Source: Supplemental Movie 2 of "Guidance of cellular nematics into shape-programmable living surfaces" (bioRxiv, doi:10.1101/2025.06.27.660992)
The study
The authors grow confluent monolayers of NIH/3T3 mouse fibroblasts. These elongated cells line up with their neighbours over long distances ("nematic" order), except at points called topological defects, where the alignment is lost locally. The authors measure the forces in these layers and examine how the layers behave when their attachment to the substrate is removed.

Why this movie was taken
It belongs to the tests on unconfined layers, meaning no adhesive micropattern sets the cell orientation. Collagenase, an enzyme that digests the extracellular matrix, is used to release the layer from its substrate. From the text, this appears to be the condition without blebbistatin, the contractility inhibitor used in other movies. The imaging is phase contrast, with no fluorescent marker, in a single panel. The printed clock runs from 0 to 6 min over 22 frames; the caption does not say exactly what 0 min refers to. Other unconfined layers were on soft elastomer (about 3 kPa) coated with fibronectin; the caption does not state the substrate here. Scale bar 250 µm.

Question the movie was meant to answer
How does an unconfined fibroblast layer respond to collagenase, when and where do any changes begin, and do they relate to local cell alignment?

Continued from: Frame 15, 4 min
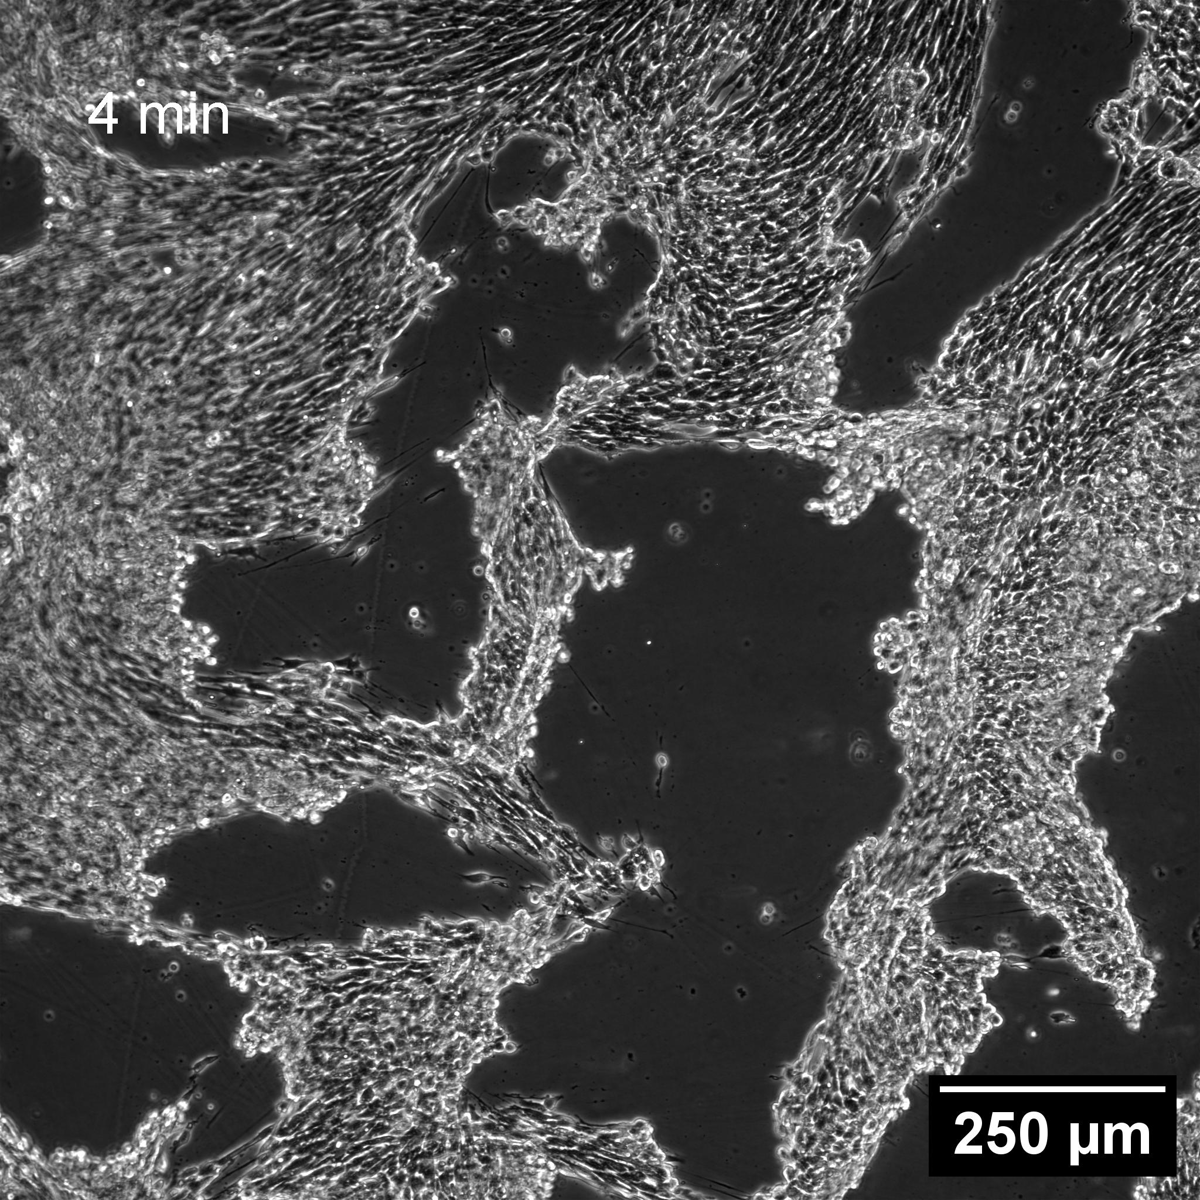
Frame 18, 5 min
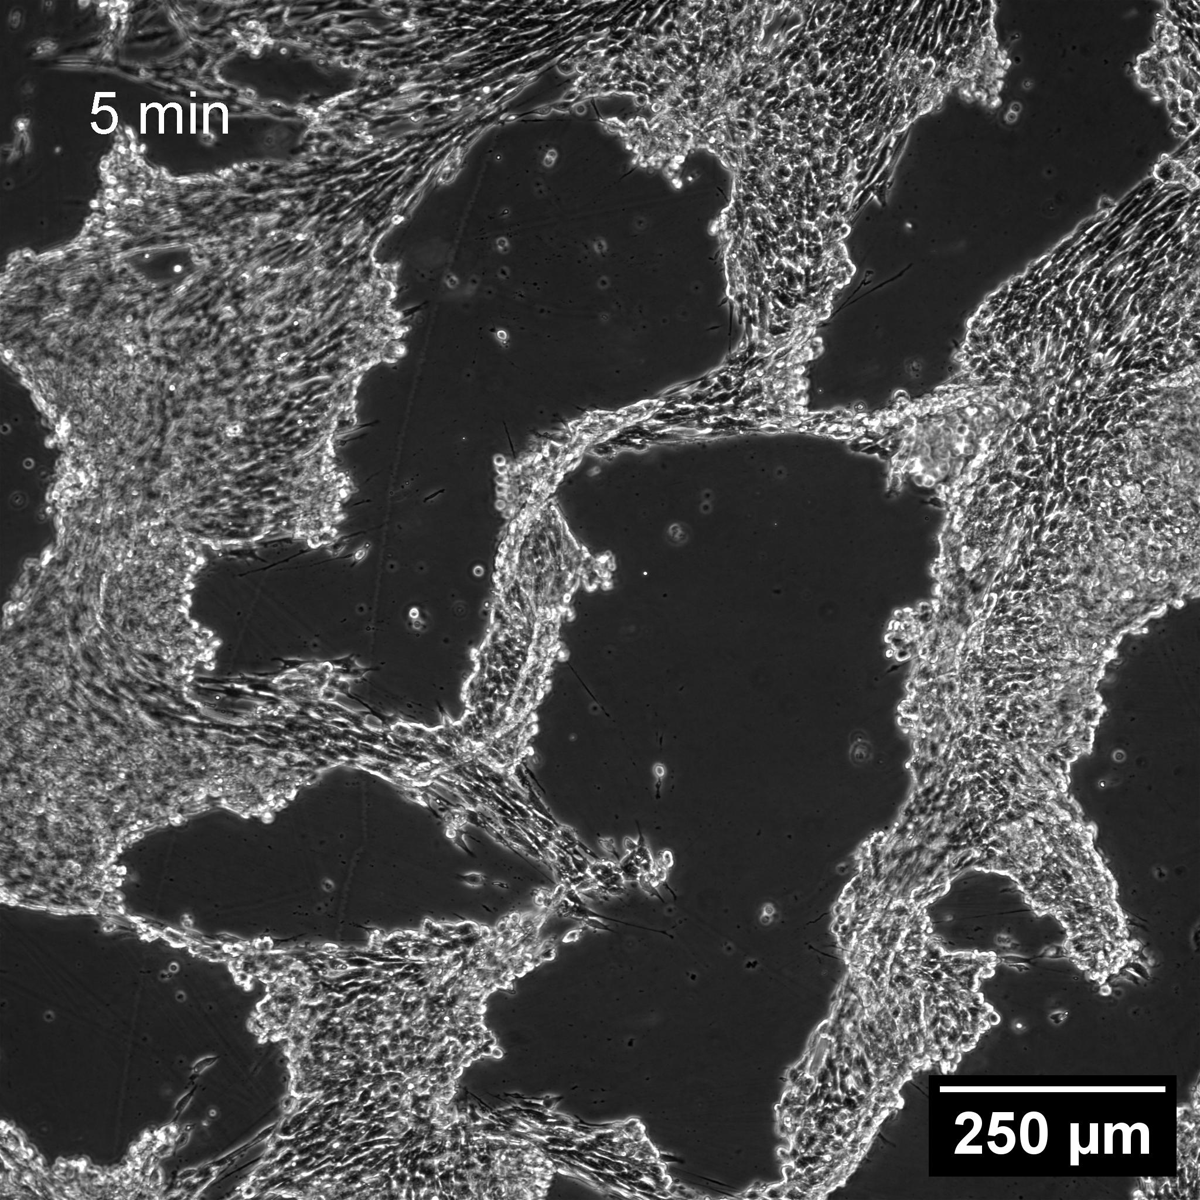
The fibroblast layer keeps contracting as a connected network: its main bridges stay intact while the cells pull inward and the upper holes go on widening. The curved domain above the former three-domain junction narrows at its neck from about 190 to 90–100 µm, roughly half of it in the first 20 seconds and the rest more slowly. Cells there lay largely across the neck and now look short and pebbled, again fitting shortening along the cell axis. Below it, the corner is drawn into a smooth, bent cord whose cells lie along its length, probably because tension through cell-cell contacts swings them into the line of pull.

The upper left, released later, retracts most: its small gaps become wide holes and the sheet draws away from new margins, so open substrate there grows from about 9 to 25% of the area. The lower half, torn earlier, barely changes (49 to 53%), so its tension has probably been largely spent or is balanced across surviving attachments. Release thus runs on a local schedule, set perhaps by enzyme access or anchorage, with alignment shaping how each piece shrinks.

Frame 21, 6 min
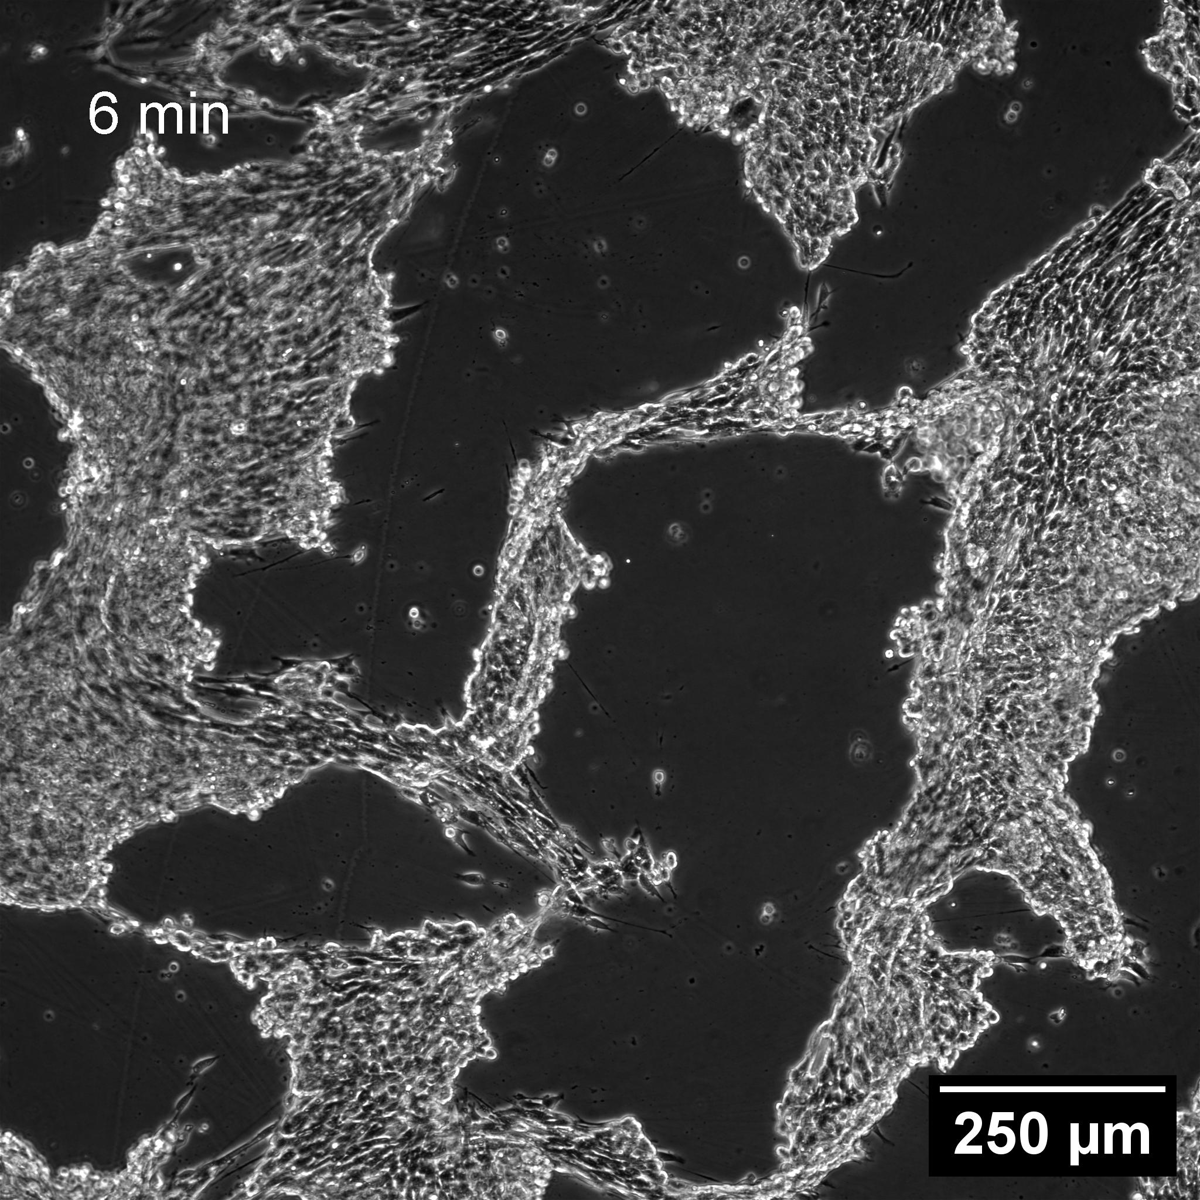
The fibroblasts' last link between the upper domain and the cords below contracts until it fails, so bridges that outlast the early tearing can still be broken by the cells' own pull. The neck shrinks from about 100 to 30 µm within roughly 20 seconds, thins more slowly to a strand a few cells wide, then parts. Sideways contraction probably loads ever fewer cell-cell contacts until they give way. The ends have separated by only about 45 µm, with a fine thread between them, against 200 µm for the earlier strap. This does not by itself mean lower tension, because the link may have parted only seconds before this frame. The bent cord below keeps its shape, so it still has support.

At the upper left, aligned cells draw back as slits join the main hole, while the lower half stays nearly still. By now the sheet is compact islands and cords: disorder biased some early tears, but release spread through aligned regions too, on local schedules.

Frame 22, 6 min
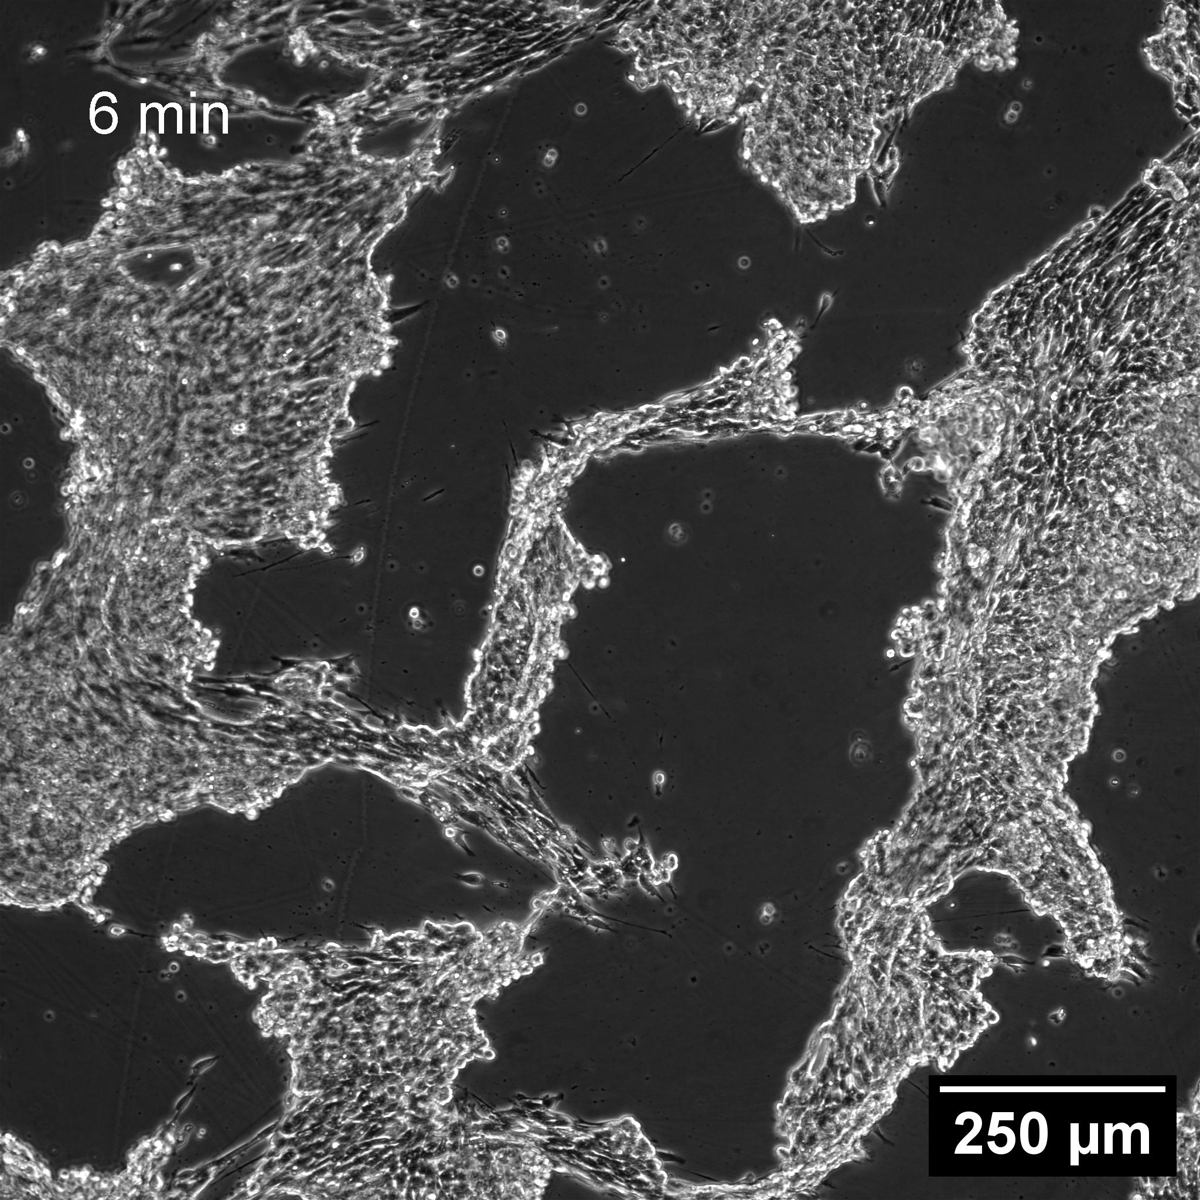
The upper fibroblast domain completes much of its recoil once its link to the bent cord is gone. In about 20 seconds the gap grows from about 45 to 110 µm, and the thread no longer spans it. Most of this comes from the upper tip, which pulls back about 50 µm and blunts, while the stub on the cord shortens only slightly, by some 15 µm. The upper domain probably contracts toward its remaining attachments, whereas the cord is still held at both ends. A neighbouring cell stays behind and becomes compact with a thin tail, so its own anchor outlasted the tissue link.

The quiet lower half was not fully spent either: the slender cord joining its left-hand islands parts by roughly 50–70 µm, leaving only a stranded cell and fine strands in the gap. Most broad islands barely move, so failure is now concentrated in narrow links, where few contacts probably share the load.

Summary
The fibroblast layer behaves as a pre-tensioned sheet. Cells pull on one another, probably through actomyosin acting mostly along their length, while matrix anchors keep the sheet spread. Collagenase should weaken those anchors, although neither digestion nor force is visible here. In the study's blebbistatin-treated layer given collagenase (Supplemental Movie 4), no gap opens through 21 min on that movie's clock and the layer then lifts off as one sheet, which supports contractility as what tears this one.

At 0 min the sheet is closed and still. At 1 min a hole about 50 µm wide opens within one frame interval in a disordered mesh near a central three-domain junction, after cells beside it had crept a micrometre or so. By 2 min it reaches about 200 µm and many other holes appear, too fast for crawling. By 3 min the lower half is widely torn, and gaps open along the upper disordered band and as slits between aligned cells. From 4 to 5 min these merge, the upper left releases late, and slender cells become short and pebbled. By 6 min compact islands and cords remain, and narrow links are still snapping. Elastic recoil probably drives the fast steps, with active contraction contributing to the slower shrinkage.

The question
The movie answers this partly. The response is clear: the layer holds, tears at many sites, then retracts into islands and cords, between the 1 and 6 min frames. The first clear hole is at 1 min, in poorly aligned cells; 0 min may not mark enzyme addition.

The relation to alignment is suggestive. The first hole opens about 125 µm from the core of a −1/2 junction, at one of the least ordered spots in the field, and swallows that junction within about 40 seconds; the next large central hole opens about 110 µm from the other −1/2 junction. The first seven clear openings lie at poorly aligned sites (median near the 30th percentile of local order), while later ones are closer to typical tissue, including slits parallel to aligned cells. Disorder therefore seems to favour early tearing without being required. One field, without measured stress or enzyme access, cannot establish cause.

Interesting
1. Cells in islands become short and pebbled, while those in cords stay slender along the cord (5–6 min). Tension may maintain the spindle shape. The shape difference is clear; the cause is moderately likely. Cutting cords by laser while imaging actin would test whether their cells shorten at once.

2. The upper left stays closed until 3–4 min, then retracts strongly. Anchorage, matrix thickness or enzyme delivery may vary locally. The delay is clear, its cause unknown. Labelling collagen and fibronectin, and reversing the flow or the side of enzyme addition, would separate these.

3. Single cells and thin strands stay on the substrate after the sheet leaves (2–6 min). In places, cell-cell links may fail before cell-matrix anchors, perhaps because fibronectin adhesions resist collagenase. I am fairly sure some cells remain, unsure what the strands are. Paxillin, cadherin and membrane markers, with fibronectin staining, would show which links broke.

